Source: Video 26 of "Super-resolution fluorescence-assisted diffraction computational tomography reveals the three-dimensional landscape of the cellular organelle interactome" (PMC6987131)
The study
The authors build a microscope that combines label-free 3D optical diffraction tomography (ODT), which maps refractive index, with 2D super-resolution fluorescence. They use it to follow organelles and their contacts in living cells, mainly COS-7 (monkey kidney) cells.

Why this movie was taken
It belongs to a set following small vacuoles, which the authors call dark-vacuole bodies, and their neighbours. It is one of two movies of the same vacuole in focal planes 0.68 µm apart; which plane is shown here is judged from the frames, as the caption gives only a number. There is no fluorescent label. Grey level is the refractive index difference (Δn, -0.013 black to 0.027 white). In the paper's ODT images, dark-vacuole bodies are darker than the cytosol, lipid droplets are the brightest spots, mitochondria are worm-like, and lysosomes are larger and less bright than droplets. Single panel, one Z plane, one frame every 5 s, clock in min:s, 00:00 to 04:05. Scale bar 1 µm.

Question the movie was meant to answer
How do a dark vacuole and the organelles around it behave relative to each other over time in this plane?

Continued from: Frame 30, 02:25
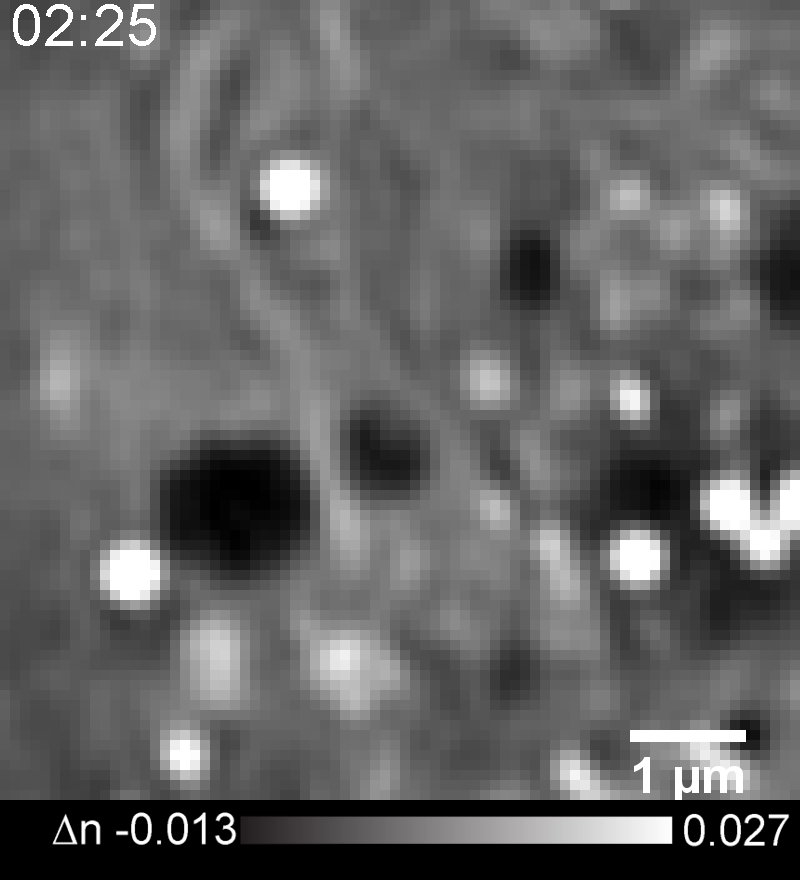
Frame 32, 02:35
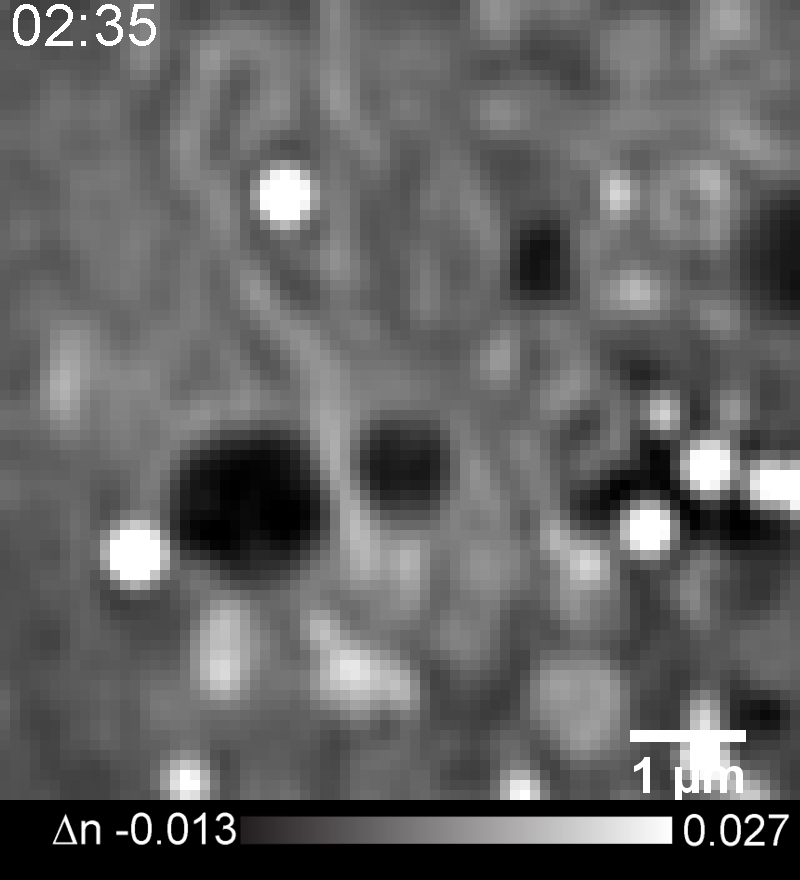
The large vacuole, the mitochondrion and the second vacuole shift right together by about 0.1–0.15 µm, so the mitochondrion stays sandwiched between them. Earlier the two vacuoles moved independently, so shared cytoskeletal movement or crowding explains this step as well as tethering. The droplet instead climbs about 0.15 µm along the large vacuole's lower left flank, mostly after 02:30; if a link holds it, the contact can slide or flex. The mitochondrion's upper part breaks from its loop at 02:30 and rejoins by 02:35, again more like tilting out of focus than fission.

Toward lower right, a smooth, moderately dense round body about 0.8 µm across appears within 5 s. It probably is a lysosome entering this plane, since assembly that fast is unlikely.

The beaded ring disperses into separate spots and a smaller ring, which weakens the looping-mitochondrion idea. The leading droplet and its neighbour close from about 0.95 to 0.75 µm, so their separation isn't lasting.

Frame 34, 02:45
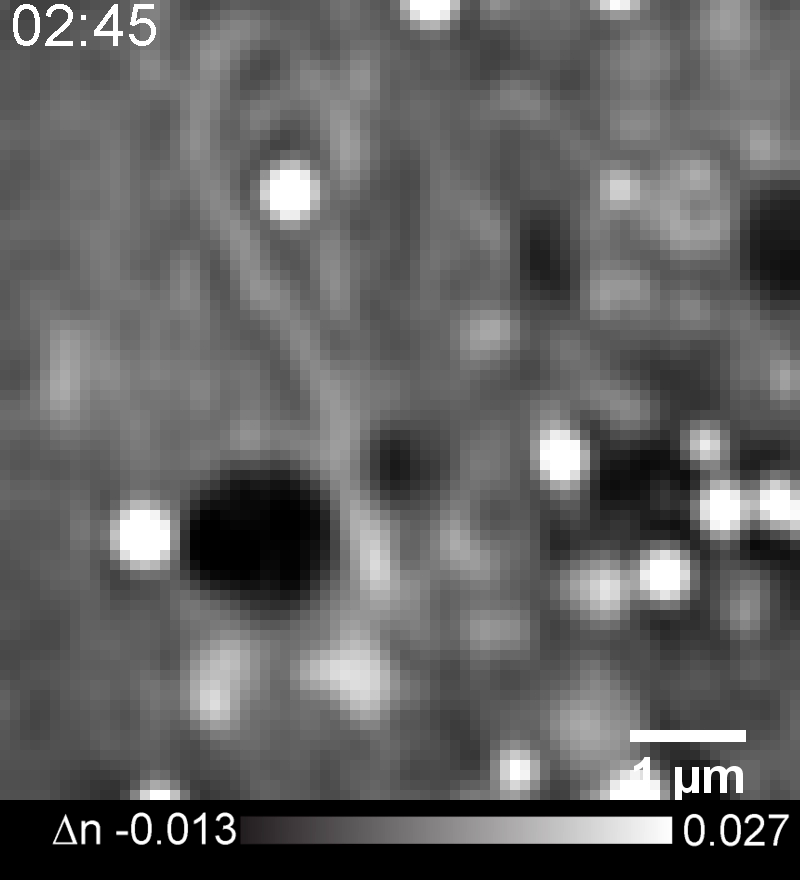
The droplet works its way around the vacuole without letting go: over 10 s it shifts from the vacuole's lower left to its left side, yet their centres stay about 1.0–1.1 µm apart. It first rises about 0.2 µm by 02:40, then nearly stops as the vacuole drops about 0.25 µm past it. This supports a contact that slides or rolls, as a tether mobile in the membrane would allow; confinement in crowded cytoplasm remains possible.

The descent is partly regional, since the dense body below, the droplet chain to the right and the round probable lysosome also sink by 0.2–0.4 µm. The second vacuole stays at its level, shrinking and paling as it probably leaves focus, while the mitochondrion remains between the two vacuoles as a continuous tubule.

The round body blurs, supporting movement through focus. A droplet appears left of the chain and brightens within 10 s, too fast for likely growth, so it probably entered this plane. Another crosses above at about 0.1 µm/s after 02:40, perhaps motor-driven.

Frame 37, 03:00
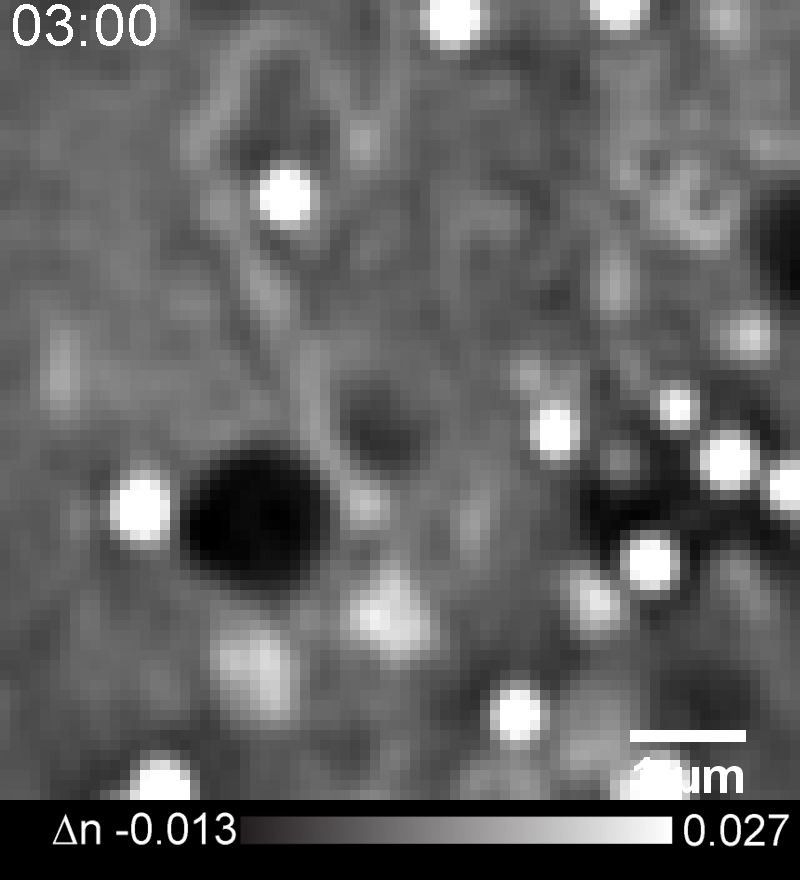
A patch of cytoplasm to the right of the vacuole surges upward, and the vacuole and its droplet take little part. Between 02:55 and 03:00 the probable lysosome, the second vacuole and part of the droplet chain each rise by about 0.3–0.4 µm, while the large vacuole rises under 0.1 µm and its droplet barely moves. The upper droplet hardly shifts, so this is local flow or cytoskeletal pulling rather than whole-cell drift.

The pair had moved earlier: by 02:55 the droplet climbed about 0.25 µm, ahead of the vacuole, which followed by about 0.2 µm. Their centres remain about 1 µm apart, so the droplet can lead as well as trail, though a shared pull would look similar.

The mitochondrion stays between the two vacuoles, but its lower visible end draws up roughly 0.5 µm with the lysosome, through co-movement, retraction or tilt out of focus. Its upper hook separates at 02:50 and nearly rejoins by 03:00. The smallest dark body fades by 02:55, again probably leaving focus.

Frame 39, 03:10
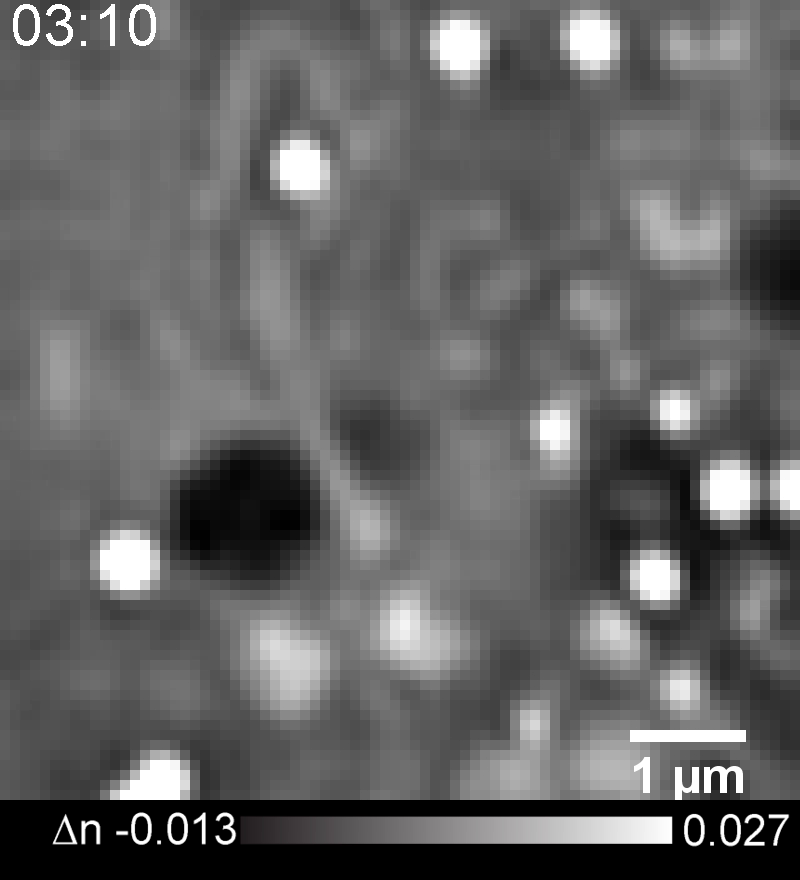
The droplet rolls back down the vacuole's side. By 03:05 it drops about 0.5 µm and shifts slightly left, then stops, undoing much of its earlier climb. The vacuole moves only about 0.15 µm left, then a little back up and right. Their centres part only from about 1.0 to 1.1 µm, so proximity again survives a change of angle. The dense body below and the probable lysosome shift about 0.2 µm rightward over the same step, so shared flow doesn't easily explain the droplet's move. A mobile tether fits, but motor transport or confinement could also produce it.

The mitochondrion keeps its course between the two vacuoles, its lower visible end reaching about 0.2 µm back down. Its upper part rejoins the loop at 03:05 and separates again by 03:10, another reversible break that favours focal tilt over fission. Inside the loop, the upper droplet rises about 0.3 µm.

Toward lower right, a droplet climbs about 0.8 µm, mostly after 03:05, if its dimmer image at 03:10 is the same one. That pace would suit motor transport combined with movement out of focus.

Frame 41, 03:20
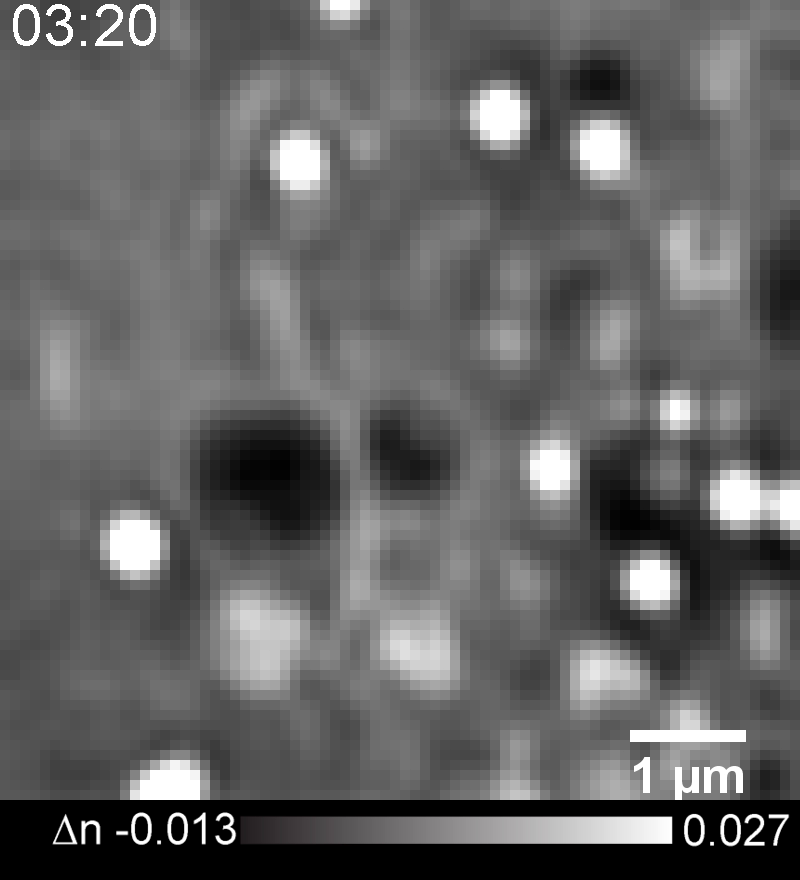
The vacuole breaks closer contact with its droplet as it climbs. It moves about 0.35 µm toward upper right, mostly up by 03:15, while the droplet covers less than half that and stops following to the right. Their centres part from about 1.1 to 1.3 µm, leaving roughly 0.4 µm between the surfaces. In other work, membrane contact sites typically hold membranes within 30 nm (PMC4585249), so a close contact is open here; only a long linker or shared confinement could still associate the pair. The vacuole's section also shrinks from 1.24 to 1.15 µm and turns uneven, while in the paired plane it stays full-sized at 1.28 µm, so it is moving out of this plane too. The dense body below moves left and up while the probable lysosome sinks slightly, so shared flow doesn't explain the step.

The second vacuole shifts right and darkens, probably regaining focus. The mitochondrion stays wedged between the two vacuoles, now about 0.25 µm apart, and after 03:15 its lower part swings upright and reaches further down, through extension or tilting into focus.

At the top, two droplets descend about 0.7 and 0.9 µm, mostly within 5 s, a pace that suits motor transport or local flow. A small dark body, probably a vacuole, appears behind one and closes on it by 03:20; the pairing may be chance.

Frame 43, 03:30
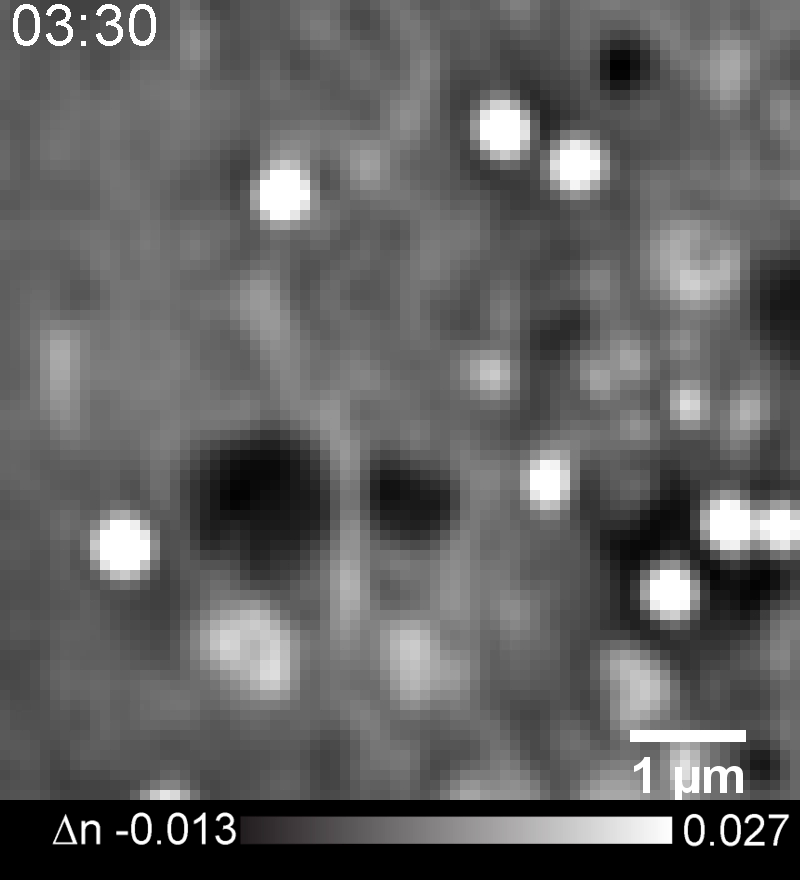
The large vacuole sinks again, but its droplet doesn't follow. The vacuole drops about 0.2 µm, mostly after 03:25, while the droplet edges only about 0.1 µm left, so their centres stay about 1.25 µm apart with a visible gap. The pair remains neighbours, but this step shows no coupling. The vacuole looks uneven along its underside, near the dense body. In the paired plane it stays round and wider, about 1.3 µm against 1.15–1.2 µm here, so this plane now probably cuts it off-centre, where neighbours can dent or overlap its edge.

The second vacuole descends about 0.4 µm, mostly by 03:25, ahead of the large one. The mitochondrion stays between them, though its upper part fades by 03:30, probably out of focus. Several droplets also sink 0.1–0.3 µm, so regional movement contributes.

At the top, the small dark body follows its droplet down, then reverses about 0.5 µm as their centres part from 0.6 to 0.95 µm. That pairing was transient. Its staying dark well clear of the droplet favours a real vacuole over a reconstruction artefact, and the fast reversal suits motor switching or local flow.

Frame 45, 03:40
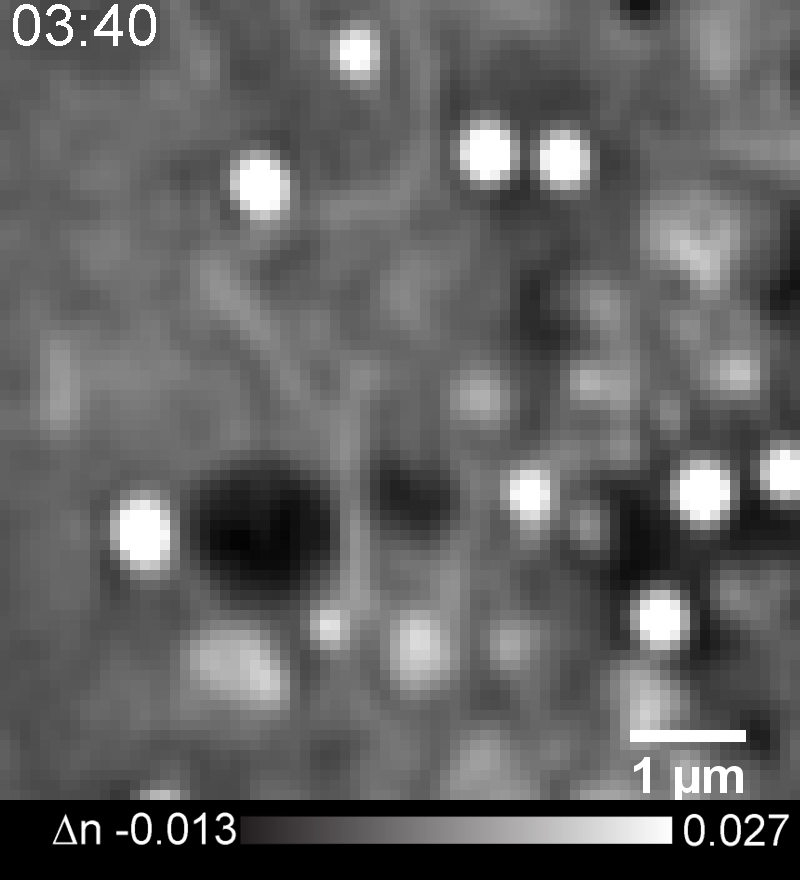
The droplet comes back to the large vacuole, so the gap of the last two notes was temporary. By 03:35 it moves about 0.17 µm toward a vacuole that barely shifts, bringing their centres from about 1.25 to 1.0 µm apart. The vacuole then sinks roughly 0.2 µm as the droplet edges up, leaving the droplet on its left side at that same spacing. A loose, mobile tether would allow this stretch and return, but so would confinement, and the droplet may simply have been pushed back. The vacuole's uneven underside rounds up as the dense body below slips down and left.

The mitochondrion's upper part reappears by 03:35, again favouring focal tilt over fission. The second vacuole pales in place, probably leaving focus, and a small dense spot appears at the mitochondrion's lower visible end by 03:40, probably entering it.

Farther right, two touching droplets separate from about 0.4 to 0.75 µm between centres, mostly after 03:35, while the leading droplet drops away below. These contacts are also temporary.

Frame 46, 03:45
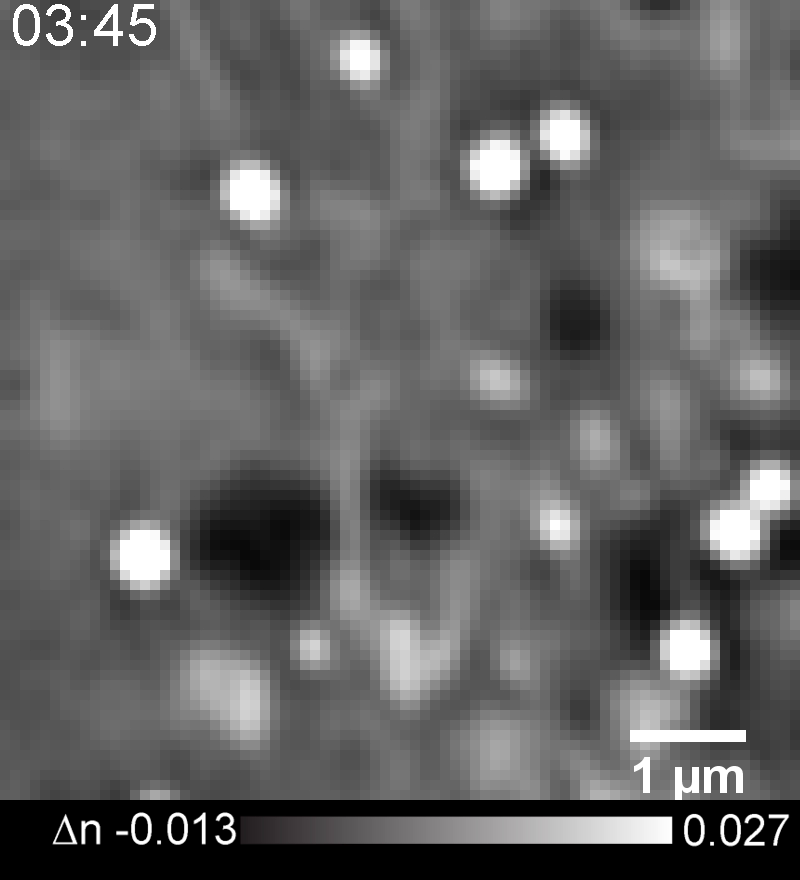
Cytoplasm to the right of the vacuoles shifts as a group. Three droplets there each travel about 0.35-0.45 µm down and right within 5 s, while the vacuole sinks only about 0.05 µm, so local flow or cytoskeletal pulling is likelier than separate motor runs. A fourth droplet moves the opposite way sideways, closing on its neighbour from about 0.75 to 0.5 µm between centres; the separation in the last note was therefore reversible.

The large vacuole's own droplet drops about 0.2 µm along its left side, yet their centres stay about 1.05 µm apart. The dense body below sinks too, so regional movement could contribute alongside a sliding tether.

The mitochondrion, still between the vacuoles, now appears to run into the probable lysosome, which forms a V with a tubule on its far side. Contact, overlap or a bent tubule would all look like this, making that body's lysosomal identity less certain. The small dense spot moves away.

Farther right, the smallest dark body returns: a diffuse dark area becomes round again. In the paired plane this small vacuole never disappears and can be followed to the same spot, so it is coming back into this plane rather than forming anew.

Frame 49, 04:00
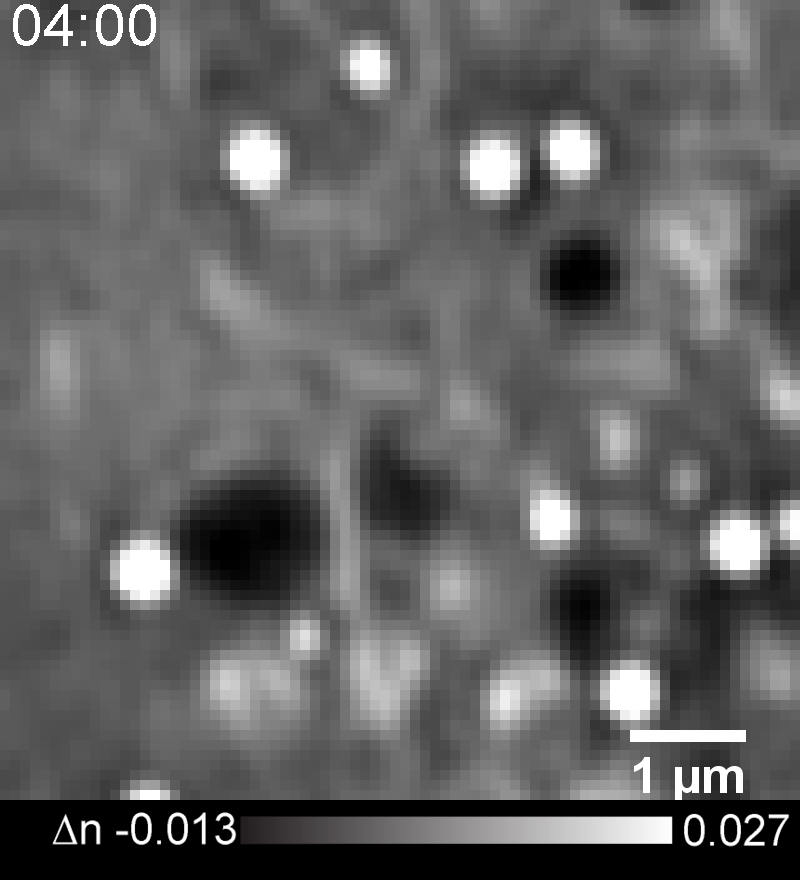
The large vacuole closes on its droplet again, drifting about 0.15 µm left after 03:50 while the droplet jitters and ends slightly lower. Their centres go from about 1.05 to 0.95 µm apart. Here the vacuole does the approaching, so neither tether nor confinement gains much support.

The mitochondrion still stands between the two vacuoles, but by 03:55 the diagonal tubule no longer turns down into it and instead continues over the second vacuole. Its repeated breaks and rejoinings could therefore reflect two overlapping tubules as well as focal tilt; fission remains possible. The V's far arm also fades, so its tubule was probably only a passing neighbour of the probable lysosome. A dense spot climbs past there, covering about 0.8 µm in 10 s after 03:50, a pace compatible with motor transport.

Farther right, the smallest dark body, back in this plane, darkens and sharpens to full vacuole contrast while rising about 0.4 µm. The leading droplet shifts about 0.6 µm down and left, mostly after 03:55, and the dark patch beside it ends similarly displaced; that could be a companion vacuole or an artefact.

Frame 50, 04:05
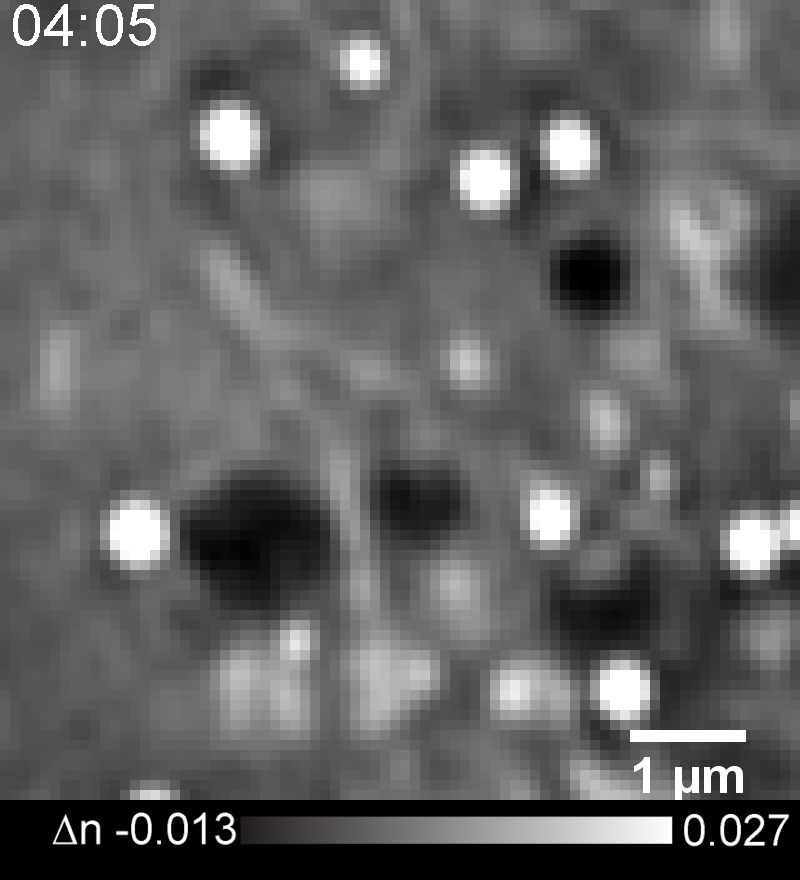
The droplet rolls up the large vacuole's left side once more, climbing about 0.3 µm while the vacuole shifts under 0.1 µm the other way. Their centres stay near 1.05 µm apart, with a thin gap. Over four minutes the droplet has trailed, led, separated and returned, so this plane shows a lasting but loose association. A mobile tether fits, but shared confinement is not excluded.

The diagonal tubule now forks. One arm passes down between the two vacuoles and the other continues over the second, so last note's turn away was not a permanent switch. Overlapping mitochondria or one branched mitochondrion would explain this better than fission.

The dense spot that had been climbing stops within about 0.05 µm of its last place, so its run was a short one, as an intermittently engaged motor or a passing local flow would give. A different dense spot, above and beyond the second vacuole, rises about 0.4 µm. The upper droplet moves 0.3 µm up and left. The dark patch by the leading droplet broadens to about 0.9 µm although the droplet barely moves, favouring a deforming or tilting vacuole over an artefact.

